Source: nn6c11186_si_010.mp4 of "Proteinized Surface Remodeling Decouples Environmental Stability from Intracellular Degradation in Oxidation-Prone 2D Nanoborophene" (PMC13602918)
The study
The authors coat borophene, a sheet-like boron nanomaterial, with human serum albumin to make PBPH. They compare PBPH with uncoated borophene outside and inside A549 human lung cancer cells.

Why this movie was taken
It is part of a set following the material in live, unfixed cells by label-free holotomography (Tomocube HT-X1, 40x, NA 0.95). There is no dye; grey level reports refractive index (RI), brighter is higher, with a printed scale of 1.321 to 1.372. Untreated A549 cells also contain high-RI lipid droplets, and nothing in the frames is labelled as PBPH. Single panel. The printed counter runs from frame 288 of 361 (09:34:00) to 361 of 361 (12:00:00), about 2 min per time point; many video frames are repeats. The focal plane may change. Scale bar 5 µm.

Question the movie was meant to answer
What happens over time between the cells and the material around and inside them?

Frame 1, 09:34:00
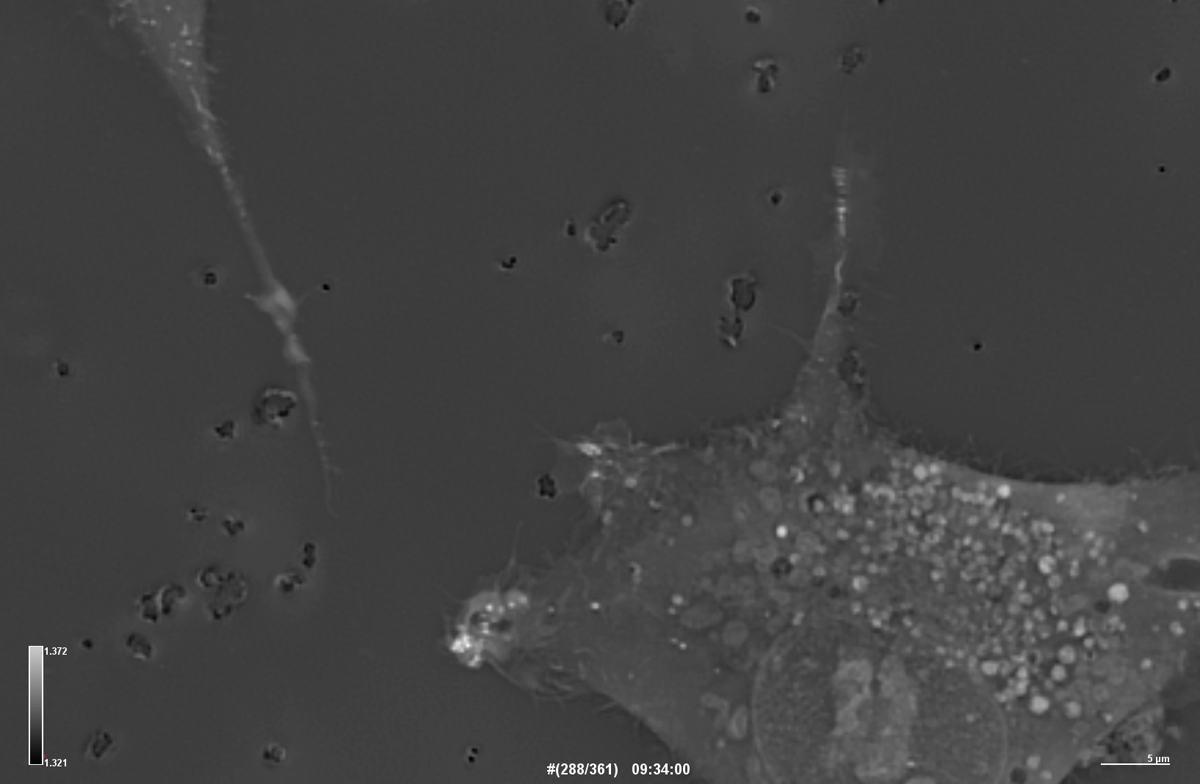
These are living A549 lung epithelial cancer cells, adherent and migratory, which sample their surroundings with filopodia and ruffles and can engulf material by endocytosis or macropinocytosis, then sort it through endosomes toward perinuclear lysosomes. The experiment asks whether albumin-coated borophene is met, captured and processed along such a route. Refractive index mostly reports dry mass and lipid, so no organelle or particle is identified by a label.

At 9 h 34 min on the clock, the large cell is well spread and looks intact, with a smooth nuclear outline and dense nucleoli. Beside the nucleus it holds a crowd of round, high-index bodies; the brightest are probably lipid droplets, the dimmer ones perhaps endosomes or lysosomes, and none can be called PBPH. Its margin carries fine filopodia or retraction fibres, a dense, probably ruffling tip, and a tapering process. A neighbour extends a long, thin process with a swelling partway along.

Irregular low-index clumps lie scattered between the cells and are probably aggregated material, their darkness possibly a reconstruction effect of strong absorption or scattering. Two touch or overlap the tapering process, and a few dark spots lie within the cell's outline; one frame cannot separate uptake from surface attachment or vacuoles.

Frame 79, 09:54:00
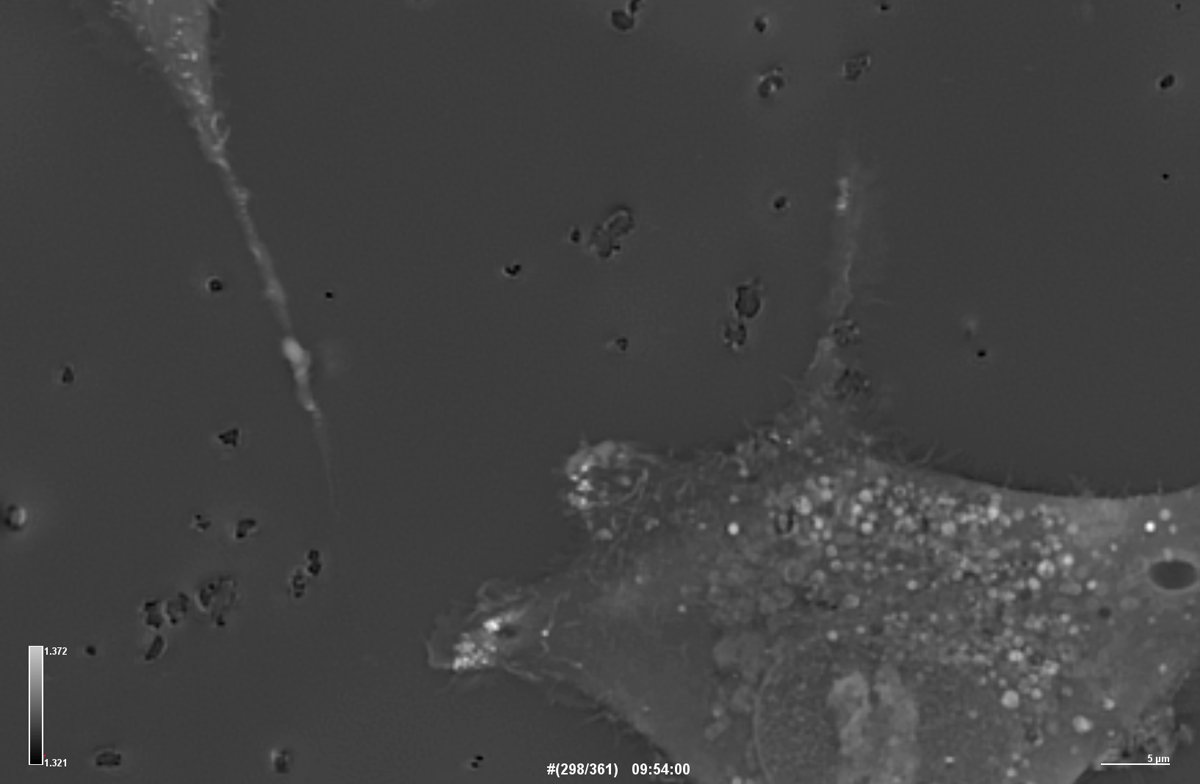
The large cell is actively working its margin: over 20 minutes a small spiky edge swells into a rounded, dense lobe, while the dense tip below it keeps remodelling. This probably reflects actin-driven protrusion, which can support macropinocytosis. The growing lobe reaches a clump about 2 µm long at 09:40 and has run over it by 09:42, when broken dark fragments lie inside the lobe's edge; by 09:44 none is seen. The cell may have taken it in or lifted it out of this plane. Another aggregate that drifts past from 09:42 is a different one, because both are visible at that moment.

The two clumps stay with the tapering process. The upper one jostles by about a micrometre from frame to frame, ending slightly nearer the cell body, which is too irregular to call transport.

In the lamella beyond the granules, a smooth body with the low index of the medium shrinks from at least 4 µm long to about 3 µm. It could be a vacuole losing fluid or a closing gap in the sheet.

The neighbour's swelling shifts outward by 09:44, then partly back, without clear tip extension.

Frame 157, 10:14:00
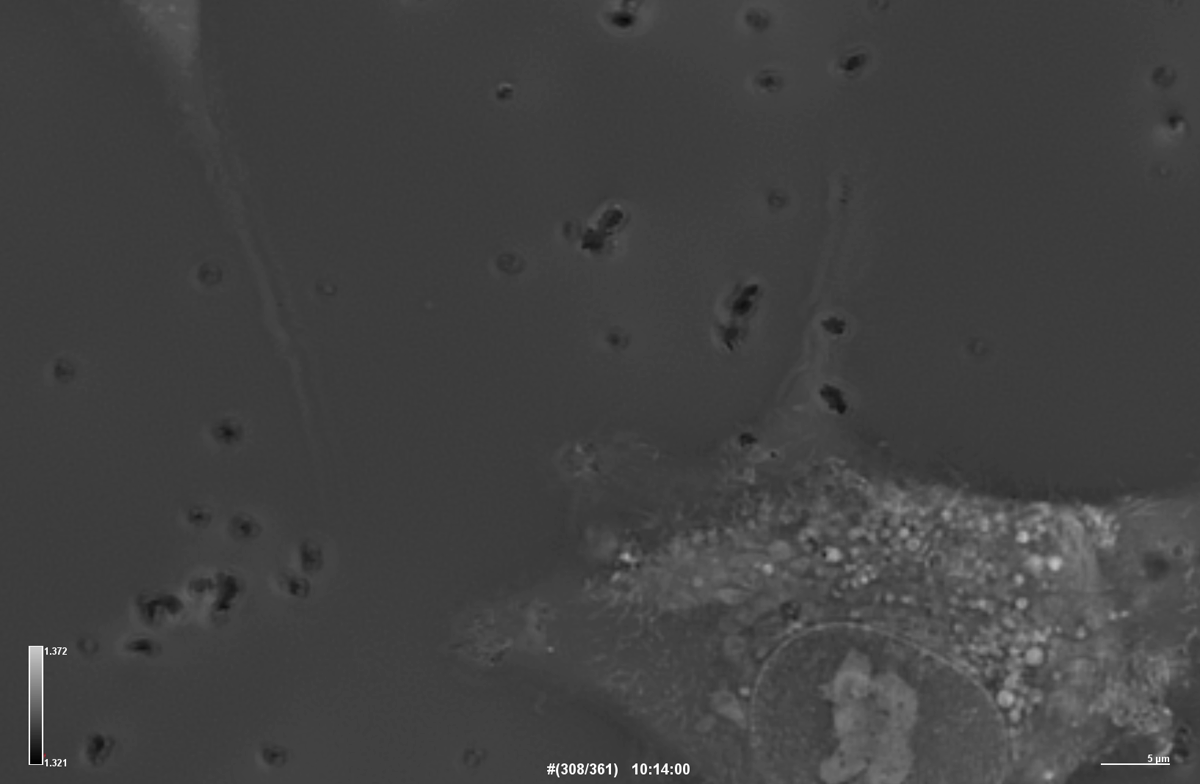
The large cell keeps remodelling its protruding edge until 10:06: the dense lower tip opens into a rounded, ring-like lobe by 10:00, while the upper lobe narrows and draws back. Its margin retreats past the place where it overran the clump at 09:42, and none is left there, so that clump was taken in or lost unseen.

At 10:06 the view steps up through the cell while the clock stands still, then remains high. Both lobes and the processes fade at once, so they lie low near the substrate and have not retracted. Higher up, fibrous high-index folds appear near the margin, probably dorsal ruffles or a cell–cell border.

The upper clump crosses about 2 µm to the other side of the process by 09:56 and is back by 10:02, as a loosely held particle could. Both clumps are sharper in the higher planes, so they probably ride on the upper surface.

Before the step, the lamellar low-index body shrinks further and rounds to about 1.9 µm. Macrophage macropinosomes shrink in this way (PMC9203271), although a closing gap would look similar. A dark, speckled body beside the nucleus is sharpest in the middle plane at 10:06, so it probably lies inside the cell as a loaded endosome or vacuole.

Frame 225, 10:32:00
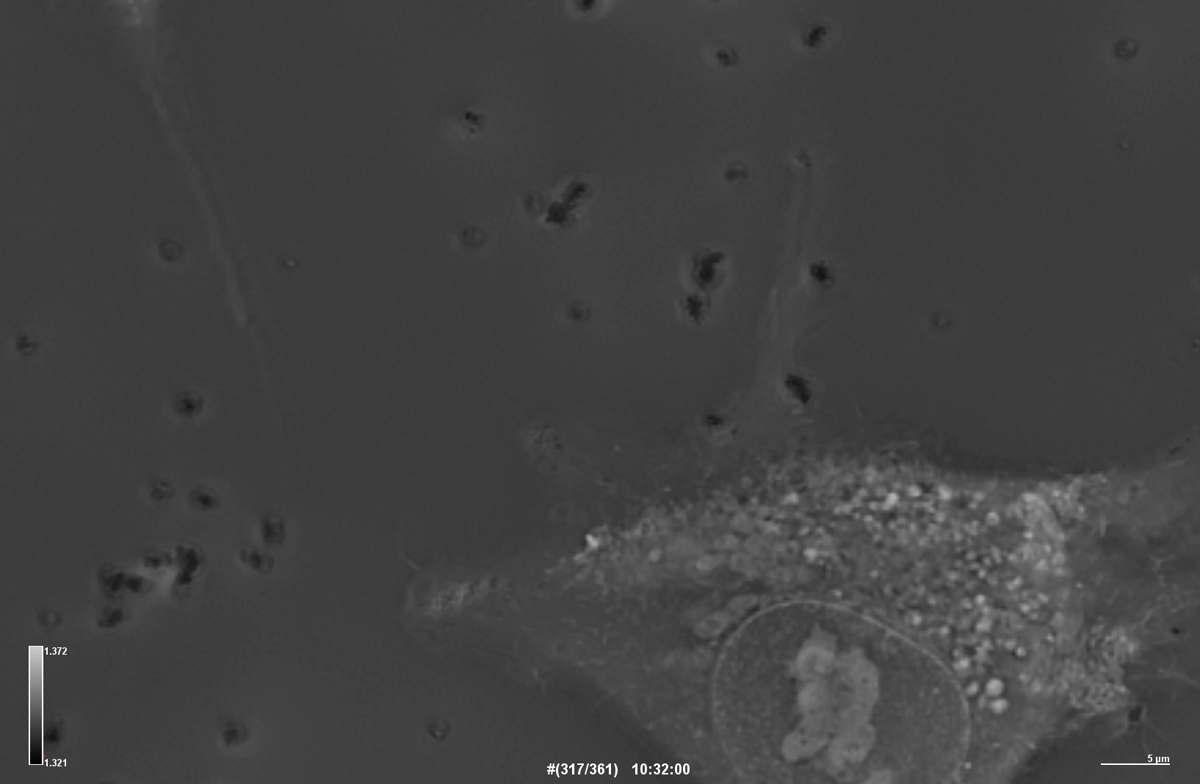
The cell keeps loose hold of the aggregates without visibly swallowing them. Judged against the settled clumps, the upper of the two on the tapering process first moves toward the lower one until 10:20, then swings back, ending about 2.5 µm farther out and to the side of the process by 10:32. The lower clump turns and creeps about a micrometre toward the cell body. The upper clump's reversal does not fit steady rearward actin transport; a flexible tether, such as a filopodium, or weak adhesion with jostling is likelier. Another aggregate arrives at 10:16, comes about 6 µm nearer the process base by 10:18 and is gone by 10:20, so suspended material can approach closely without staying. A smaller clump on the opposite side of the base keeps its place throughout.

The lower lobe narrows into a ridged tip, consistent with continued actin remodelling. The high-index granules regroup beside the intact nucleus, as expected of ongoing traffic, though small focal changes could contribute. The dark body beside the nucleus stays distinct until about 10:24 and has faded in this high plane by 10:32, so whether it holds internalised material remains unresolved.

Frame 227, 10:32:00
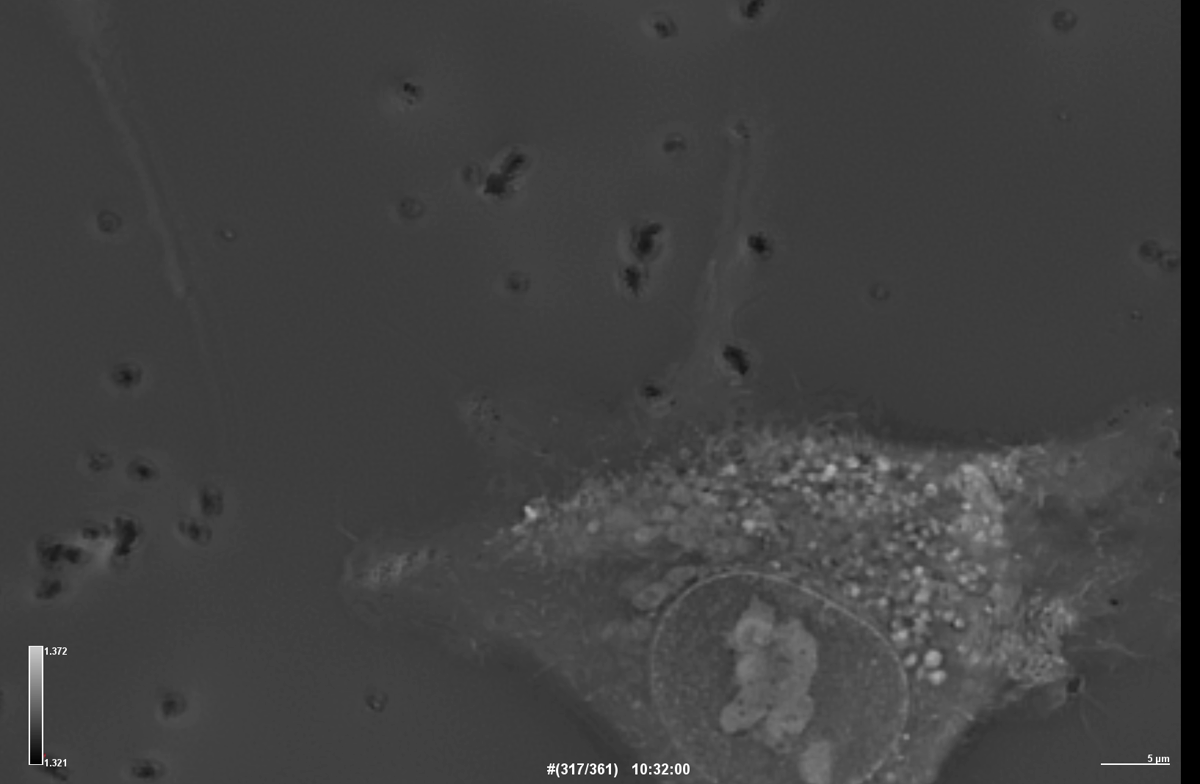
The cells have no time to act here: the clock stays at 10:32 and the view only slides across the same recorded moment. The two clumps by the tapering process, the granules beside the nucleus and the marginal folds all keep their relative positions, so this interval adds no evidence for or against uptake or transport.

The slide does bring a little more of the scene into view. The nucleus shows more of a further dense body, probably another nucleolus. Beyond the large cell's fibrous folds, a thin, low-index sheet with fine branching fibres continues outward. It could be a neighbour or this cell's own lamella, so the folds may mark a cell–cell border rather than a free ruffling edge. Small dark bodies lie on or in this sheet and at the foot of the folds; they might be captured material, but gaps or vacuoles would look similar.

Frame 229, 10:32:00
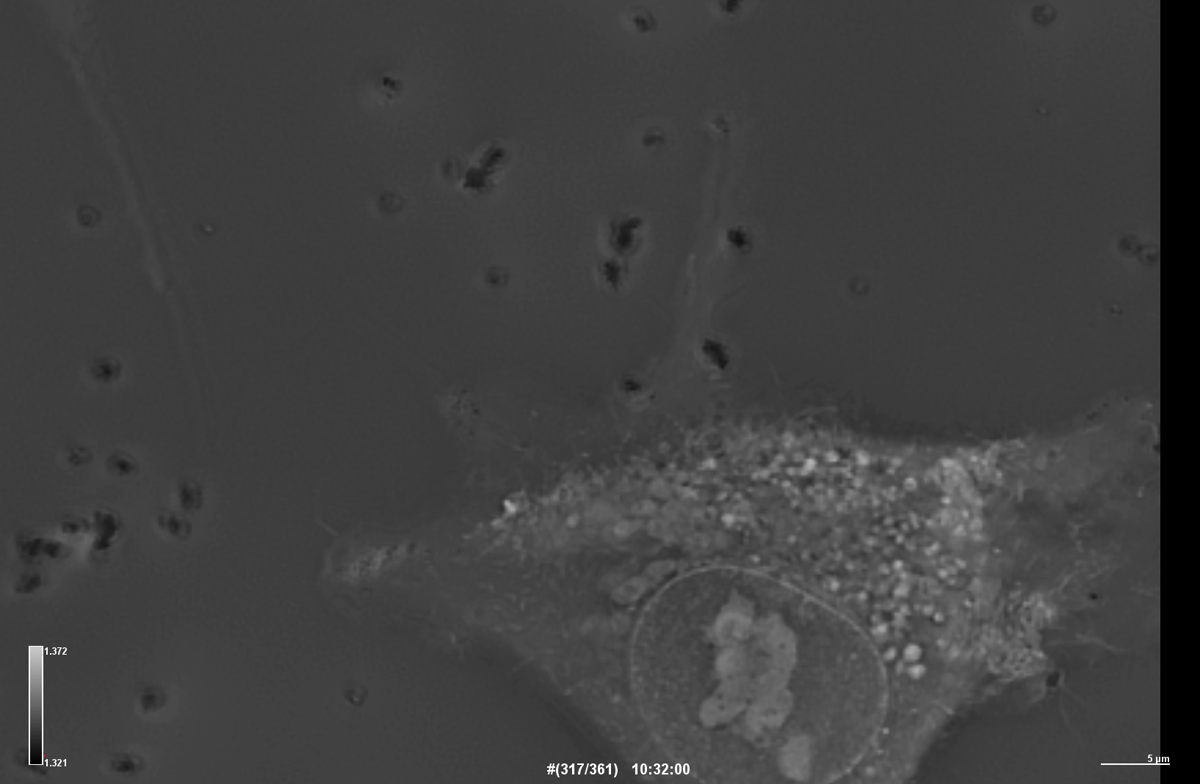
The cells still have no time to act: the clock remains at 10:32 and the same recorded moment slides past. The two clumps by the tapering process, the granules and the marginal folds keep their relative positions, so nothing here bears on uptake, transport or ruffling.

The held moment does allow a closer reading of the cytoplasm. The cell packs its high-index granules on the side of the nucleus facing the folds, with the largest round bodies, probably lipid droplets, close to the nuclear envelope. Many small dark spots lie directly between these granules. They could be vacuole or endosome lumens, or low-index fringes that reconstruction leaves around dense droplets, so they are weak evidence for internalised material. The small dark bodies in the thin sheet beyond the folds stand apart from such droplets and are less easily explained that way, but their depth remains unknown.

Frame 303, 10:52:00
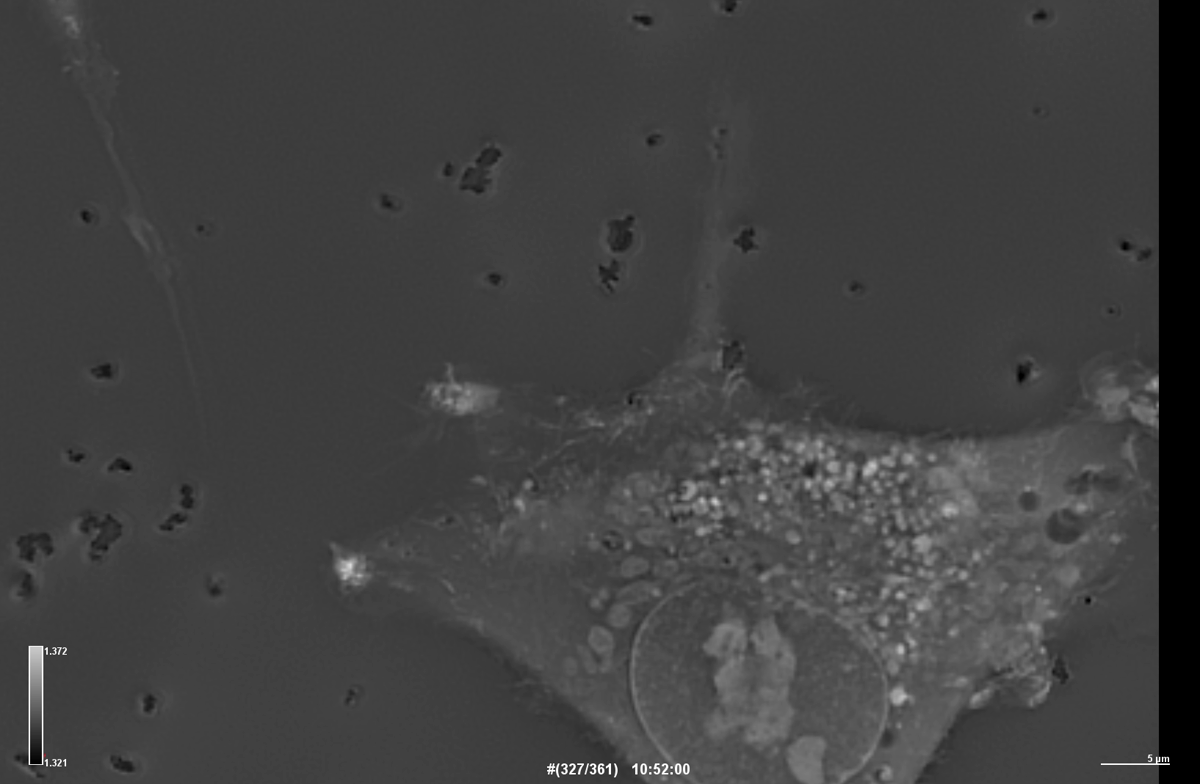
The large cell holds low-index bodies in its lamella that behave like fluid-filled vacuoles. They become clear when the view steps down through the cell at 10:34 with the clock held. They are about as low in index as the medium, far from the very dark, jagged aggregates, so dilute fluid is likelier than swallowed material. In one unchanged plane, a long body at 10:46 separates by 10:52 into a rounder one about 2.5 µm across and a small neighbour. A vacuole may have divided, or a gap in the sheet may have been bridged. Granular cytoplasm continues into this region, so it is probably this cell's own lamella beneath raised folds.

The dark, speckled body beside the nucleus reappears in both middle and low planes at 10:34 and lasts until about 10:44, which supports an intracellular position without naming its content.

At 10:34 both marginal lobes are bright only near the substrate. In one matched plane they are faint from 10:44 to 10:48, then dense, spiky knots by 10:52, a real burst of remodelling.

A small piece beneath the upper clump at 10:34 is gone by 10:36. The lower clump shifts about a micrometre sideways, and another aggregate stays against the marginal folds; both show contact, not uptake.

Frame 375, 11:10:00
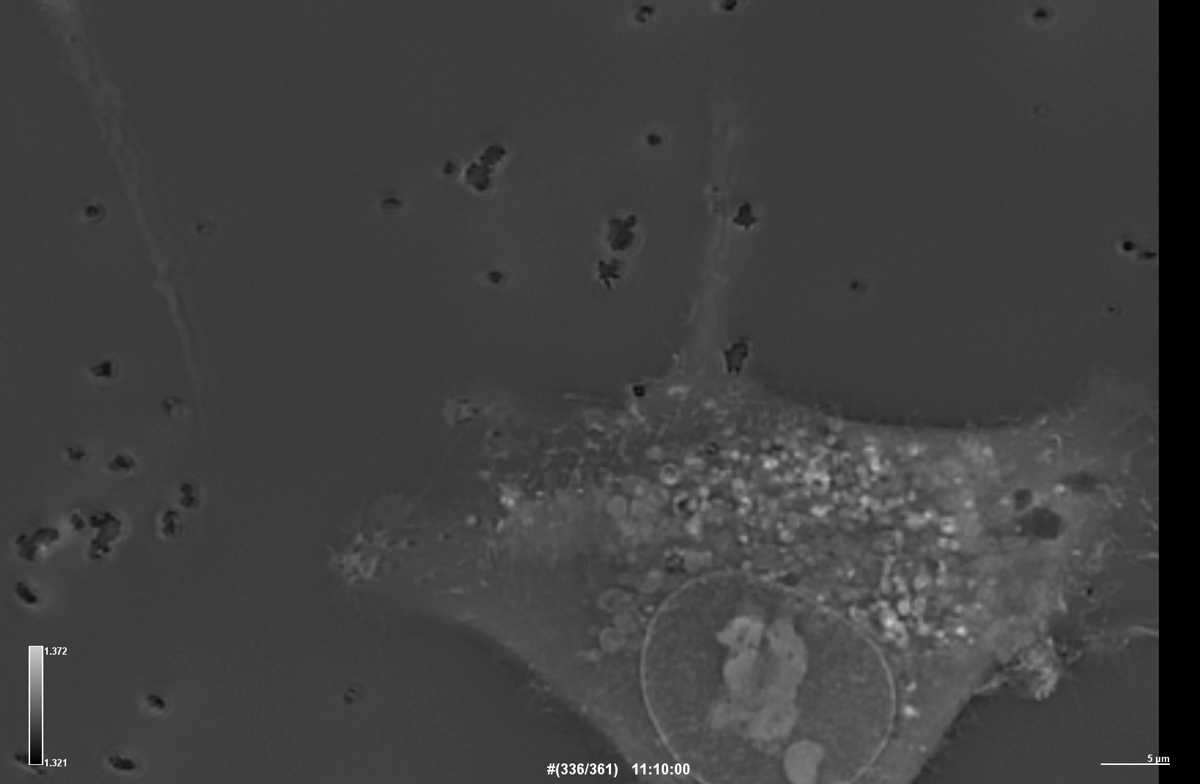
The large cell lets its raised margins collapse back into thin sheet, probably as local actin disassembles. The dense tip dims steadily from 10:54, whereas the upper lobe first swells into a rounded, spiky knot at 10:56 and only then shrinks. A temporary shift to a higher plane follows at 11:02, but at 11:10 the view is back in the earlier plane and both are faint, speckled patches, so the loss is real. The folded corner beyond the vacuoles flattens too, leaving fine fibres that could be filopodia or retraction fibres. An aggregate lies beside the upper lobe's fibres at 10:56 and is gone by 10:58; no aggregate is seen being drawn in as these ruffles subside.

The smooth low-index bodies persist, fade in the higher plane and return more angular. They are therefore probably real compartments low in the lamella, though holes in the sheet remain possible. Fibrous folds appear above this region at 11:04–11:06, supporting raised folds over the cell's own lamella.

The upper clump beside the process moves about 2 µm outward in irregular steps, while the lower barely shifts, as loose tethering would allow. Dark-centred rings among the granules could be endosomes or focus fringes, so uptake remains unproven.

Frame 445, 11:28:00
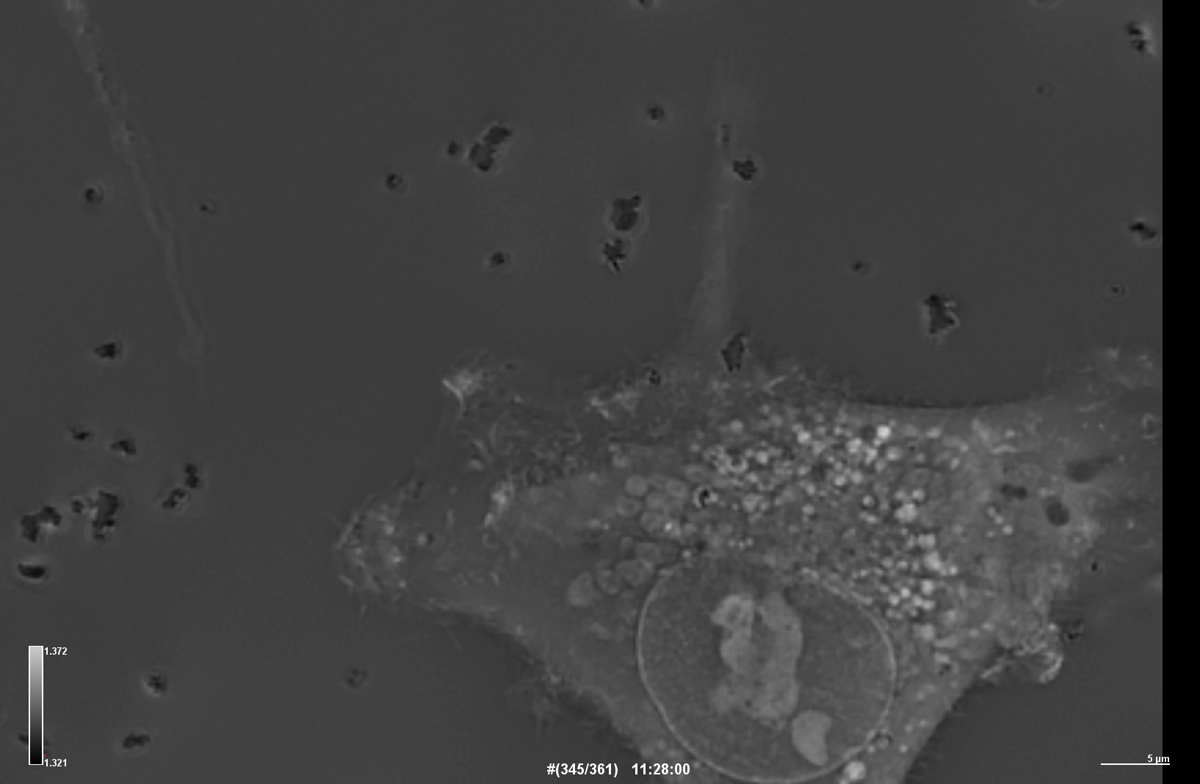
The large cell rebuilds the margins that had subsided, so the earlier collapse was one phase of a cycle. Its upper lobe becomes a spiky knot at 11:16 while the tip is still dim; from 11:20 to 11:24 the tip is a dense fan of fibres while the upper lobe is dim. The focal plane does not change, so this alternation fits independent bursts of actin assembly. By 11:28 the tip has loosened again.

Relative to settled clumps, the upper aggregate by the process moves about 2 µm outward and the lower about 1 µm toward the cell body. Such opposite motion argues against a shared transport flow. At 11:24 the upper aggregate briefly looks much larger, as if a suspended one touches or overlies it; by 11:26 it has its old size and a large aggregate, probably that visitor, lies several micrometres off the concave edge.

The largest low-index body in the lamella flattens, rounds up again and roughly halves in area, favouring deformable vacuoles or changing gaps over solid material. A dark core with a bright rim sits among the granules, a candidate loaded endosome but equally a focus fringe, so uptake remains unproven.

